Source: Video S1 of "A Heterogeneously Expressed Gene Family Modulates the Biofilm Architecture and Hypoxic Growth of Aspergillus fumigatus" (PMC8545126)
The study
The authors study small, previously uncharacterized genes (bafA, bafB, bafC) of the filamentous fungus Aspergillus fumigatus, and ask whether they affect colony shape, biofilm structure and growth in low oxygen.

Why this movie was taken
To see where the BafB protein is in living cells. The strain is EVOL20 (a hypoxia-evolved strain) with cgnA deleted, carrying bafB tagged at its C terminus with GFP and expressed from a constitutive gpdA promoter (ΔcgnA EVOL; bafB OE-GFP). Single panel, GFP only, shown inverted: darker means more BafB-GFP, and the background is pale. Per the methods for protein localization, spores were grown for about 10 h at 37°C in liquid glucose minimal medium, and unfixed hyphae of various sizes were imaged on a spinning disk confocal with a 100× oil objective. The printed clock runs from 00:00 to 02:00 (2 min, 121 frames, so about 1 s per frame). No scale bar is visible in the frames supplied.

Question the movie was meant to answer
How is the BafB-GFP signal distributed within the hyphae, and does this distribution change or stay the same over 2 min?

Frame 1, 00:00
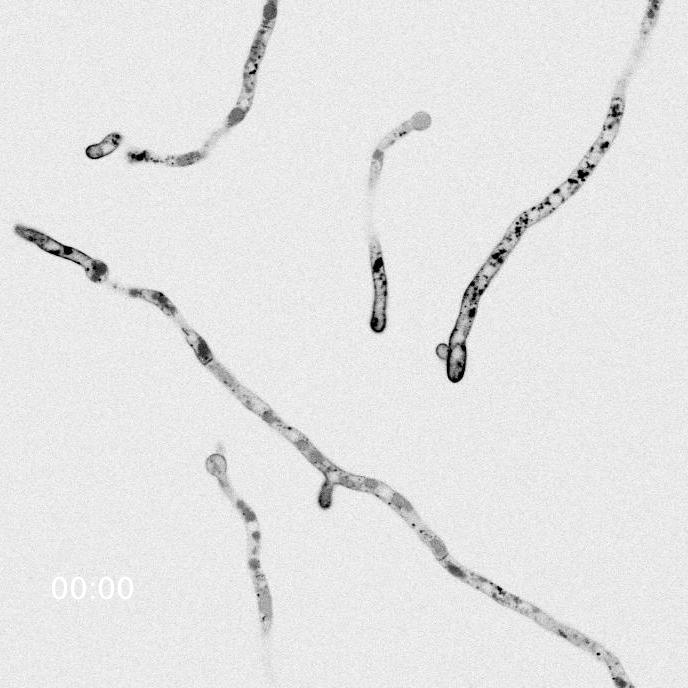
Aspergillus fumigatus grows as tubular, multinucleate hyphae that extend at their tips. In filamentous fungi generally, secretory vesicles feed the tip, while motors carry early endosomes along microtubules and vacuoles accumulate in older regions. These young hyphae, about 10 h from spores, make BafB-GFP from the constitutive gpdA promoter, so the signal reports where the protein goes, not when native bafB switches on. The movie asks whether BafB stays put or moves within two minutes.

At the start, BafB is unevenly distributed. It lines the periphery of several hyphal ends and a short side branch, and thin labelled lines cross the branched hypha, the germling and the upper curved hypha. The lines are probably septa, so both fit plasma membrane, although cortical cytoplasm remains possible. BafB also concentrates in puncta and larger, irregular clumps, densest in the long hypha that ends beside a small round cell. The branched hypha carries mostly diffuse signal, with moderately labelled rounded bodies and pale compartments that exclude the protein. A swelling near one end matches the germling's spore in size, so it is probably the original spore, with one short germ tube and one long one bearing the branch.

The rounded bodies could be vacuoles holding BafB-GFP or cleaved GFP, or nuclei; the puncta could be endosomes, vesicles or overexpression aggregates. No organelle marker settles this. Faded stretches are probably leaving the focal plane. One frame cannot show which pools are mobile.

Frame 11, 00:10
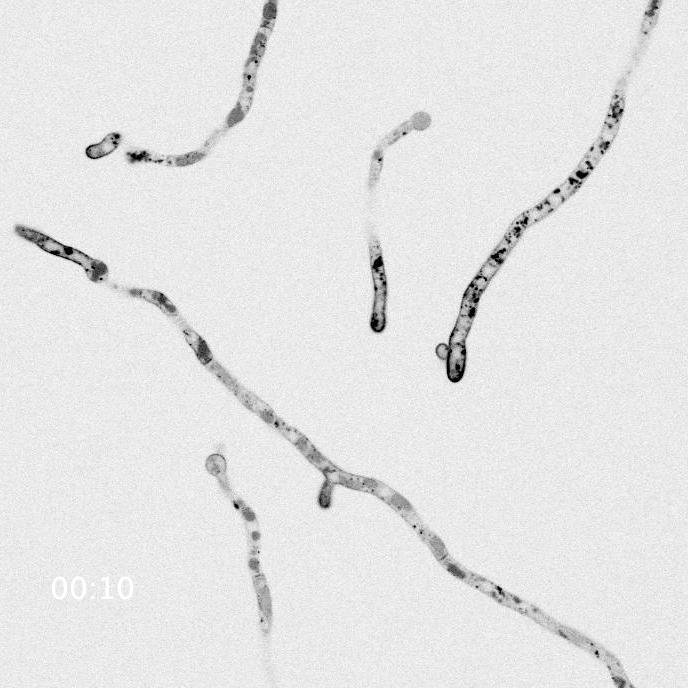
BafB now separates into a mobile and a stable pool, and some mobile carriers make directed runs. In the short germling, a dense BafB carrier appears in the neck beside the swollen spore at about 00:04 and travels steadily away from the spore, covering nearly two hyphal widths in six seconds to reach the first rounded body. It darkens on the way, probably as it leaves the blurred neck. In the branched hypha, a small carrier runs up to the probable septum on the spore side in about six seconds, then one turns back from it. It may be the same carrier, unable to pass or simply reversing.

The peripheral signal at hyphal ends and in the side branch persists, and most large clumps and rounded bodies hold their places, though the clump in the upper curved hypha breaks into separate puncta. That argues against bulk cytoplasmic flow, which should carry neighbouring contents together. The moving puncta are probably small membrane carriers, such as endosomes, moved by motors; steady runs make fixed aggregates and simple diffusion less likely for them. No tip extends measurably, as expected over so short a time.

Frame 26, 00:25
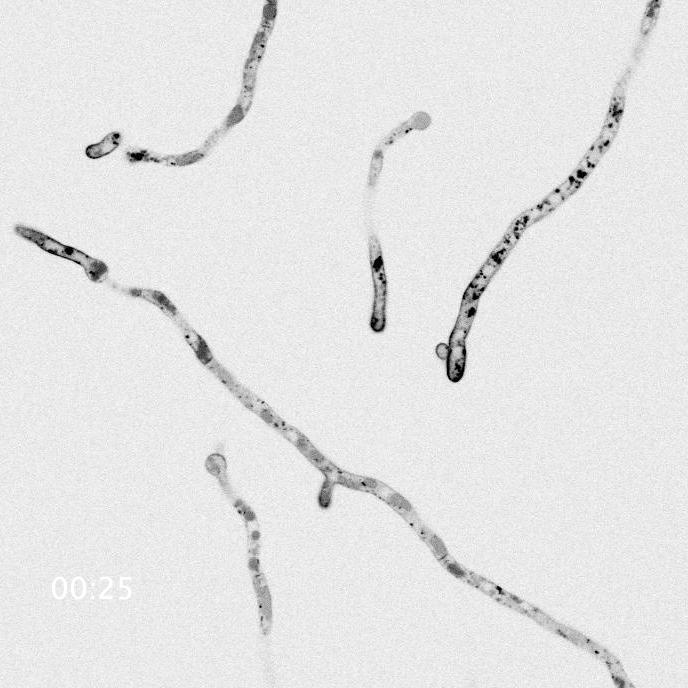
The hyphae keep the same overall BafB layout while their carriers run, split and turn back. In the branched hypha, one carrier leaves the branch junction at about 00:16, pauses a few seconds just beyond it, then continues away from the spore. It covers about two hyphal widths in nine seconds, and a second follows behind it. This one-way path fits motor transport better than diffusion, though no motor or microtubule is seen. In *Aspergillus nidulans*, early endosomes move both ways over long distances, one at more than 2 µm per second, whereas brighter, nearly static specks are probably late endosomes [PMC2884189].

In the germling, the carrier that came from the neck divides in two at the first rounded body. The leading part moves on along that body's edge, the trailing part slips back toward the spore, and both then return and meet between, leaving smaller spots. The carrier therefore behaves as separable membrane bodies.

Clumps in the heavily labelled hypha stay in the same stretches but change outline, so they too are probably clusters of smaller bodies. The middle hypha's large dense body barely moves, perhaps because it is anchored. Rounded bodies and peripheral signal persist, again arguing against bulk flow.

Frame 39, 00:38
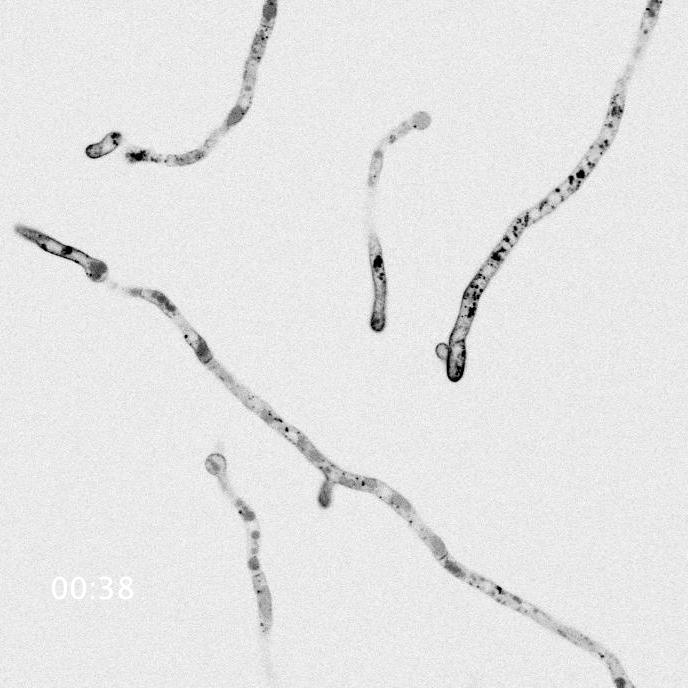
BafB carriers gather at preferred stops and can reverse direction. In the branched hypha, the carriers that passed the branch pair up beside a pale stretch, hold there for several seconds, then come together and move back toward the branch by more than a hyphal width in about three seconds. On the spore side of the branch, small puncta approach one another and become one dense spot at the edge of a pale compartment, where it lingers, while another group collects beside the neighbouring rounded body. A dense spot much farther along the hypha barely moves. Mobility therefore differs between puncta, as expected if carriers alternate between runs and pauses, or if some are tethered.

In the germling, spots beside the first rounded body come together into one dense carrier, which begins to creep away from the spore.

Near the end of the heavily labelled hypha, a compact clump becomes several smaller spots, supporting a cluster of separate bodies over a solid aggregate. The middle hypha's large body stays put while small spots beside it rearrange. The probable septa and peripheral signal persist unchanged, consistent with a stable membrane pool.

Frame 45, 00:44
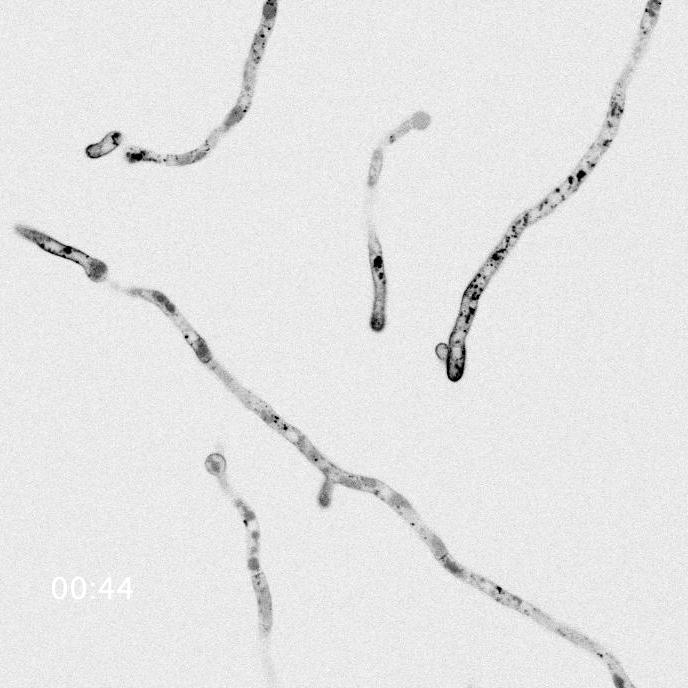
A BafB carrier in the germling now slides past an organelle. The dense spot that gathered beside the first rounded body creeps along its edge, away from the spore, by roughly one hyphal width over five seconds, briefly looking fainter before it darkens again. By the end it is entering the pale gap beyond. The carrier may be in contact with the rounded body, as an endosome touching a vacuole could be, or simply passing it; no merging is visible. The brief change in density could be clustering or focus.

In the branched hypha, the carriers that had returned toward the branch stretch out and one moves away from it again, after which this group thins. Another spot appears just on the spore side of the junction; it may have come from a spot already waiting there, and no path links it to those beyond the branch. The group on the spore side only rearranges, and the distant dense spot stays put.

In the middle hypha, small spots beside the large body rearrange into denser ones. Rounded bodies and peripheral signal persist, so carriers exchange position within a stable layout.

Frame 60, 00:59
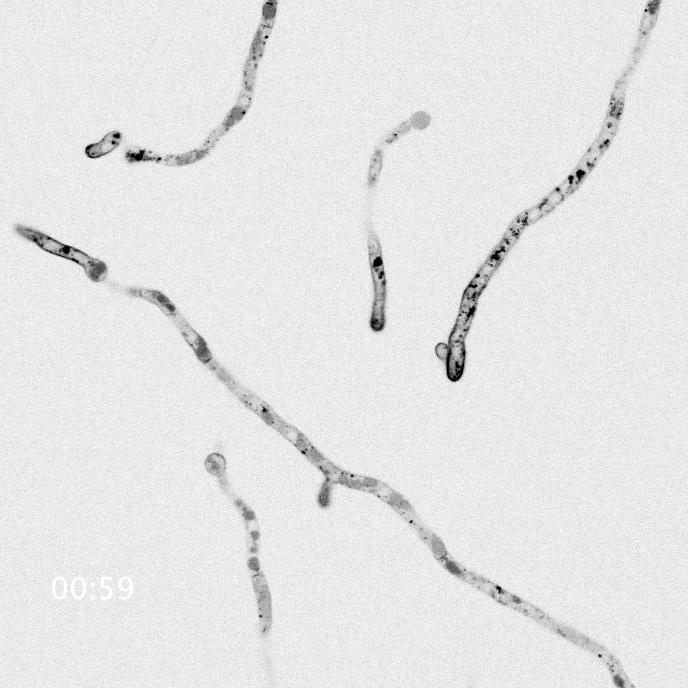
BafB carriers from one gathering place now leave in opposite directions. In the branched hypha, the dense spot at the edge of the pale compartment skirts it toward the branch, nearly vanishing for about a second, and comes to rest beside the next rounded body, about two hyphal widths away within seven seconds. Over the same seconds, the neighbouring group crosses its rounded body toward the spore and becomes one dense spot there. Opposite movements less than a few hyphal widths apart cannot come from a shared flow and fit independent, probably motor-driven carriers. Beyond the branch, a carrier drifts toward the junction, while the distant dense spot still barely moves.

In the germling, the carrier crosses the pale gap to the second rounded body, splits into two near the end, then fades within seconds. It may have dispersed or left focus; the bodies do not darken noticeably, so delivery into them is unsupported. Beyond the probable septum, another carrier runs away from it. It was already there while the first was still on the spore side, so the first did not become it.

Clumps in the heavily labelled hypha again loosen and regroup, while the middle hypha's large body and the peripheral BafB persist.

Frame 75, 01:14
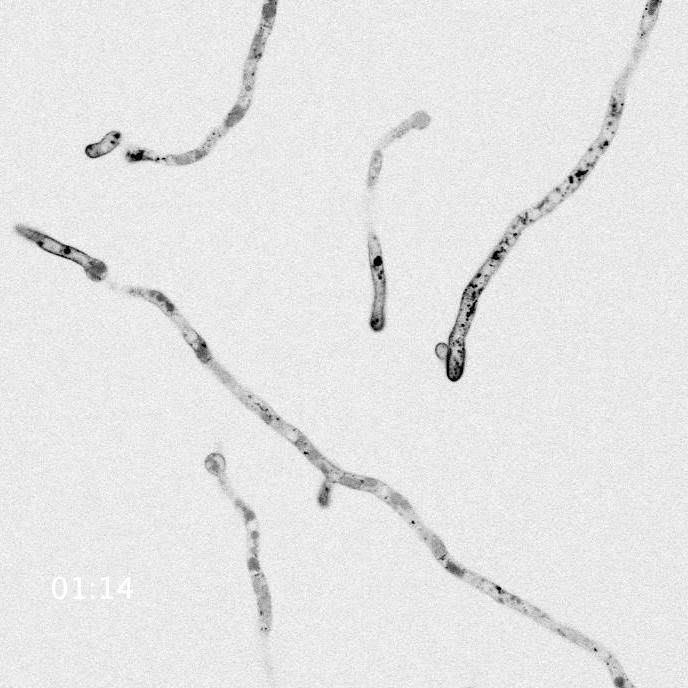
A BafB carrier reaches the branch region and turns around. In the branched hypha, the carrier drifting in from beyond the branch comes within about a hyphal width of the junction at about 01:03, reverses within a second or two, and moves away again in short steps with pauses. By the end it has covered about one and a half hyphal widths outward. A change of motor could reverse one carrier like this, but the movie reports no motor.

On the spore side, the dense spot beside a rounded body loosens into smaller puncta strung along the hypha. The spot nearer the branch slips back toward the spore and is lost for a few seconds. One then reappears at nearly the same place, shifts toward the branch and starts back. Carriers may pause repeatedly at a preferred site, or one may have left focus and returned.

Beyond the branch, another spot stays almost fixed for all fifteen seconds, probably tethered or paused. In the heavily labelled hypha, clumps regroup into a more continuous row along one stretch. The middle hypha's large body remains anchored as its small neighbours rearrange. Peripheral BafB and most rounded bodies persist, so exchange continues within an unchanged overall distribution.

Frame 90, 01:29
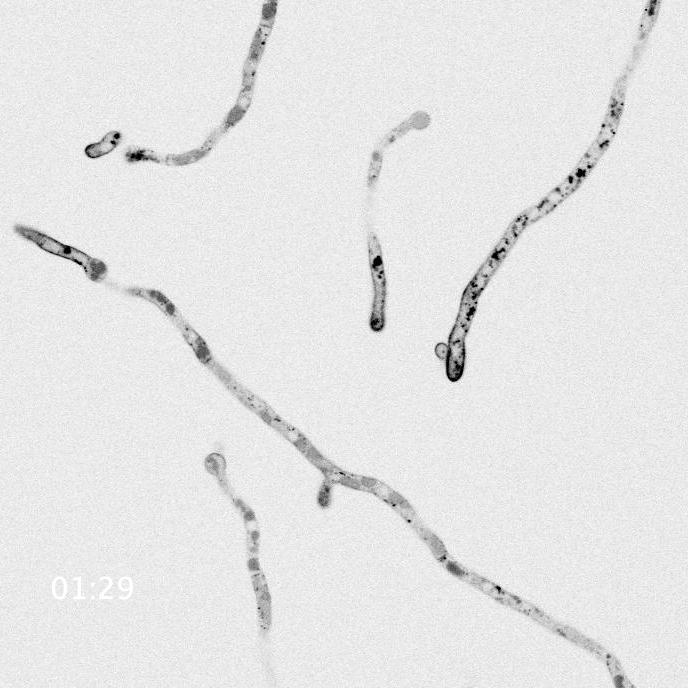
BafB carriers now make the longest run so far. In the branched hypha, the carrier that turned back near the junction continues away from it, passes a rounded body and a pale stretch, and parks beside the next rounded body at about 01:24, where it stays. From turning to parking it covers more than four hyphal widths in about twenty seconds, almost entirely in one direction. Such persistence makes diffusion or focus drift an unlikely explanation. Farther along, the nearly fixed carrier shifts only slightly toward the branch, so a running and a stationary carrier sit almost side by side.

On the spore side, the spot that had lingered near the branch fades within seconds. Puncta gathered beside a rounded body give rise to a dense spot that stretches into a short streak as it starts across that body toward the branch. In the middle hypha, a small carrier leaves the area of the large body and heads slowly toward the tip.

In the heavily labelled hypha, the continuous row of BafB separates into distinct rounded spots, supporting clusters of separable bodies, although overexpression could still promote clustering. The large body, peripheral BafB and most rounded bodies persist.

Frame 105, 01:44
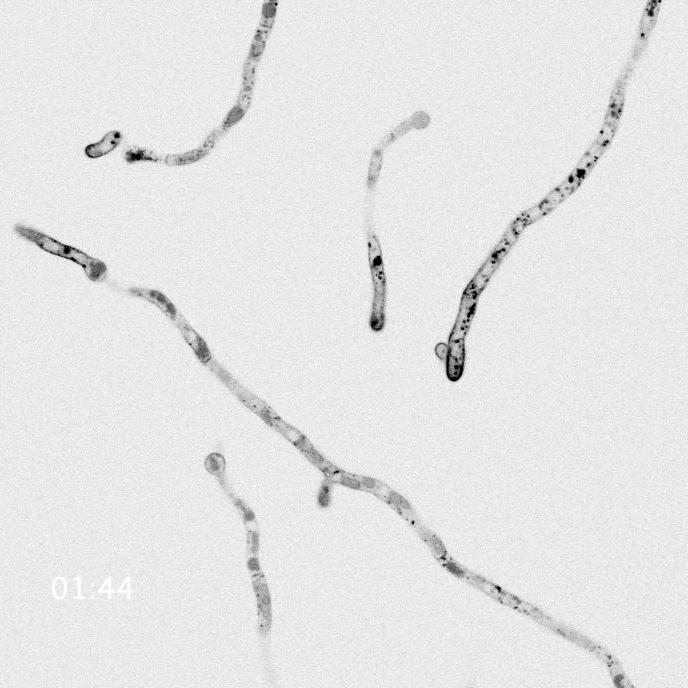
A BafB carrier runs out from the branch junction, turns, and comes back to it. In the branched hypha it moves away from the junction by more than two hyphal widths in about five seconds, reverses at the edge of a pale stretch, and returns with a pause to meet another spot at the junction by the end. The build-up there therefore includes a carrier arriving from beyond the branch, not a train of spots from the spore side. On that side, the streak completes its crossing of a rounded body and settles at the far edge of the pale compartment, still short of the branch. Beyond the branch, the parked carrier shifts slightly, then disappears, while the nearly fixed spot stays.

In the middle hypha, a second, faster carrier runs from the large body toward the tip, and spots become clearer on that body's spore-facing side. The heavily labelled hypha's clumps again loosen and regroup.

In the germling, small rounded bodies between two denser ones give way to a longer, paler body, through merging, reshaping or focus. Such plasticity leans toward vacuoles over nuclei, without settling it. Peripheral BafB persists, so the overall distribution still holds.

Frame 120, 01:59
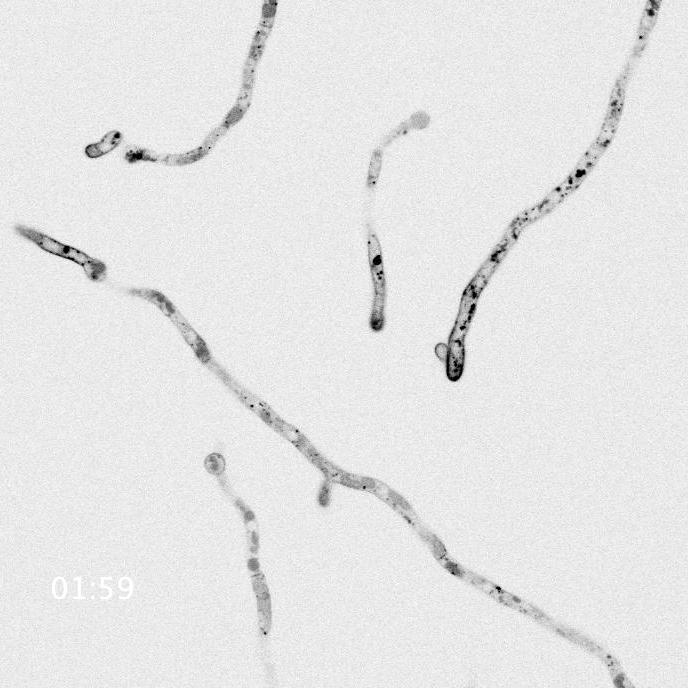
The BafB build-up at the junction disperses by outward transport. In the branched hypha, one carrier leaves the junction at about 01:46, moves away from the spore by more than two hyphal widths in about eight seconds, and parks between two rounded bodies, while a fainter spot stays at the junction. Others remain scattered on the spore side. The nearly fixed spot beyond the branch spreads and finally weakens, by moving, dispersing or leaving focus, whereas the distant dense spot remains, so tethering or pausing lasts longer for some carriers.

In the middle hypha, a small carrier runs from nearer the tip back toward the large body, so carriers in this hypha travel both ways. Small puncta become clearer on the spore side, one dense spot settles at a rounded body's edge, and the large body stays anchored. The germling's longer pale body becomes shorter and more distinct, again leaning toward vacuoles, though focus could contribute.

Over two minutes, BafB combines persistent peripheral signal and largely stable compartments with puncta that run, pause and reverse, probably vesicles or endosomes. The peripheral line has thinned at some ends, most likely through focus and bleaching. Carrier identity and the motors remain unproven, and overexpression may exaggerate the clumps.

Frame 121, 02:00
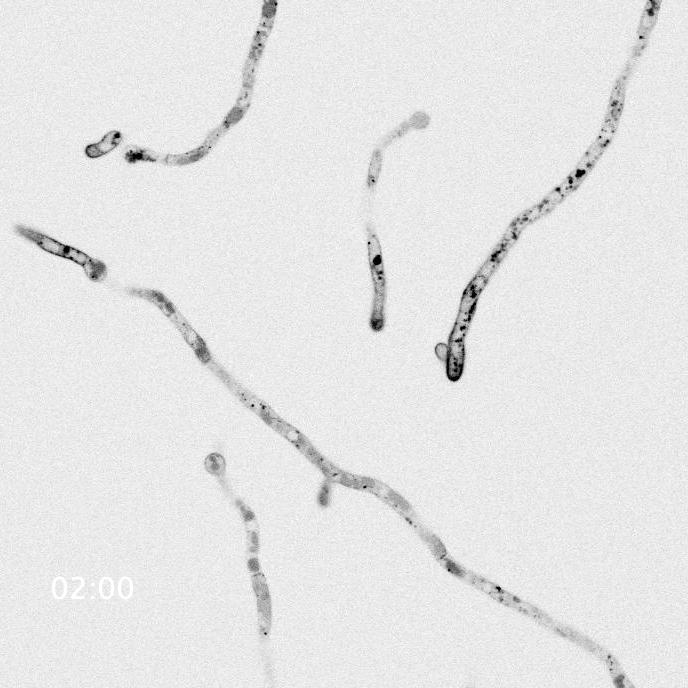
BafB's overall distribution does not change in this last second, but its smallest carriers still do. In the middle hypha, the small spots beside the large body rearrange, and a faint spot in the neck near the swollen spore is lost, while the large body itself stays put. In the heavily labelled hypha, the puncta within the clumps shift slightly but each clump keeps its place. The spot just beyond the branch and the distant dense spot in the branched hypha also remain.

A one-second step separates the pools by speed: small puncta can move or leave the thin focal plane between frames, whereas large bodies, rounded compartments and peripheral BafB hold. This fits small membrane carriers moving among larger or tethered organelles, but a single step cannot separate motor transport from diffusion or focus changes. The movie therefore ends with local mobility inside a stable distribution.

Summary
*Aspergillus fumigatus* hyphae are tubes in which organelles and membrane carriers share a crowded cytoplasm. Here the constitutive promoter supplies BafB-GFP, so the signal shows where the protein goes, not when native bafB is expressed. From 00:00, BafB lines some hyphal ends and probable septa, fills rounded bodies and concentrates in puncta and clumps. Clumps in the heavily labelled hypha repeatedly loosen and regroup, so they are probably clusters of separable bodies.

Some puncta make directed runs. In the germling, one travels from the spore neck to the first rounded body by 00:10, splits and partly turns back; a later one slides past that body from 00:33 to 00:49. In the branched hypha, neighbouring carriers leave in opposite directions by 00:59. One turns near the branch at 01:03 and then runs outward more than four hyphal widths by 01:24. Another runs out, returns to the junction by 01:44, and one leaves again by 01:54. A distant dense spot barely moves. Opposite, independent movements argue against bulk flow. By 02:00 the layout is essentially unchanged. The puncta are probably vesicles or endosomes and the rounded bodies perhaps vacuoles, but neither is identified.

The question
BafB is unevenly distributed: peripheral at several hyphal ends, diffuse or enriched in rounded bodies elsewhere, and dense in puncta and clumps, with pale compartments excluding it. Over two minutes this overall pattern stays the same while small puncta change place. The frames at 00:00 and 02:00 show the lasting layout; those around 00:10, 00:59, 01:24 and 01:44 show the runs, pauses and reversals.

The movie answers the question clearly for overall distribution, and well for the denser, slower carriers, several of which can be followed second by second. The smallest puncta still cannot be tracked, and focus changes probably weaken parts of the peripheral outline. Without markers, plasma membrane, endosomes, vacuoles and motors remain inferences, and overexpression may alter the pattern.

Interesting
1. Carriers in one cytoplasm run, pause and reverse beside others that stay fixed, such as the branched hypha's distant dense spot from 00:00 to 02:00. Typical traced runs cover about a quarter to a half of a hyphal width per second. In *A. nidulans*, endosomal proteins likewise mark long-range bidirectional carriers and brighter static specks, interpreted as early and late endosomes [PMC2884189]. I am confident of directed runs and of the difference in mobility, not of the motor or organelle. Early and late endosome markers, microtubule depolymerization and dynein or kinesin-3 mutants would test both.

2. BafB marks thin cross-lines, probably septa, in the branched hypha, germling and upper curved hypha from the start. A carrier in the branched hypha runs up to one line and one turns back by 00:10, and puncta lie beside another at 01:44. BafB could associate with septal membrane, and the septum could be a stop for carriers. I am moderately confident of the septa, less so of a stop. Calcofluor white and a membrane dye, plus counts of crossings and reversals at septa, would test both.

3. The branched hypha has a strongly outlined segment on one side of a round swelling, probably the original spore, and weaker, more diffuse signal on the other. This could reflect different physiological states or membrane delivery in two germ tubes. My confidence is low because depth differs. Z-stacks, a free cytoplasmic fluorescent protein and natively expressed BafB-GFP would test it.

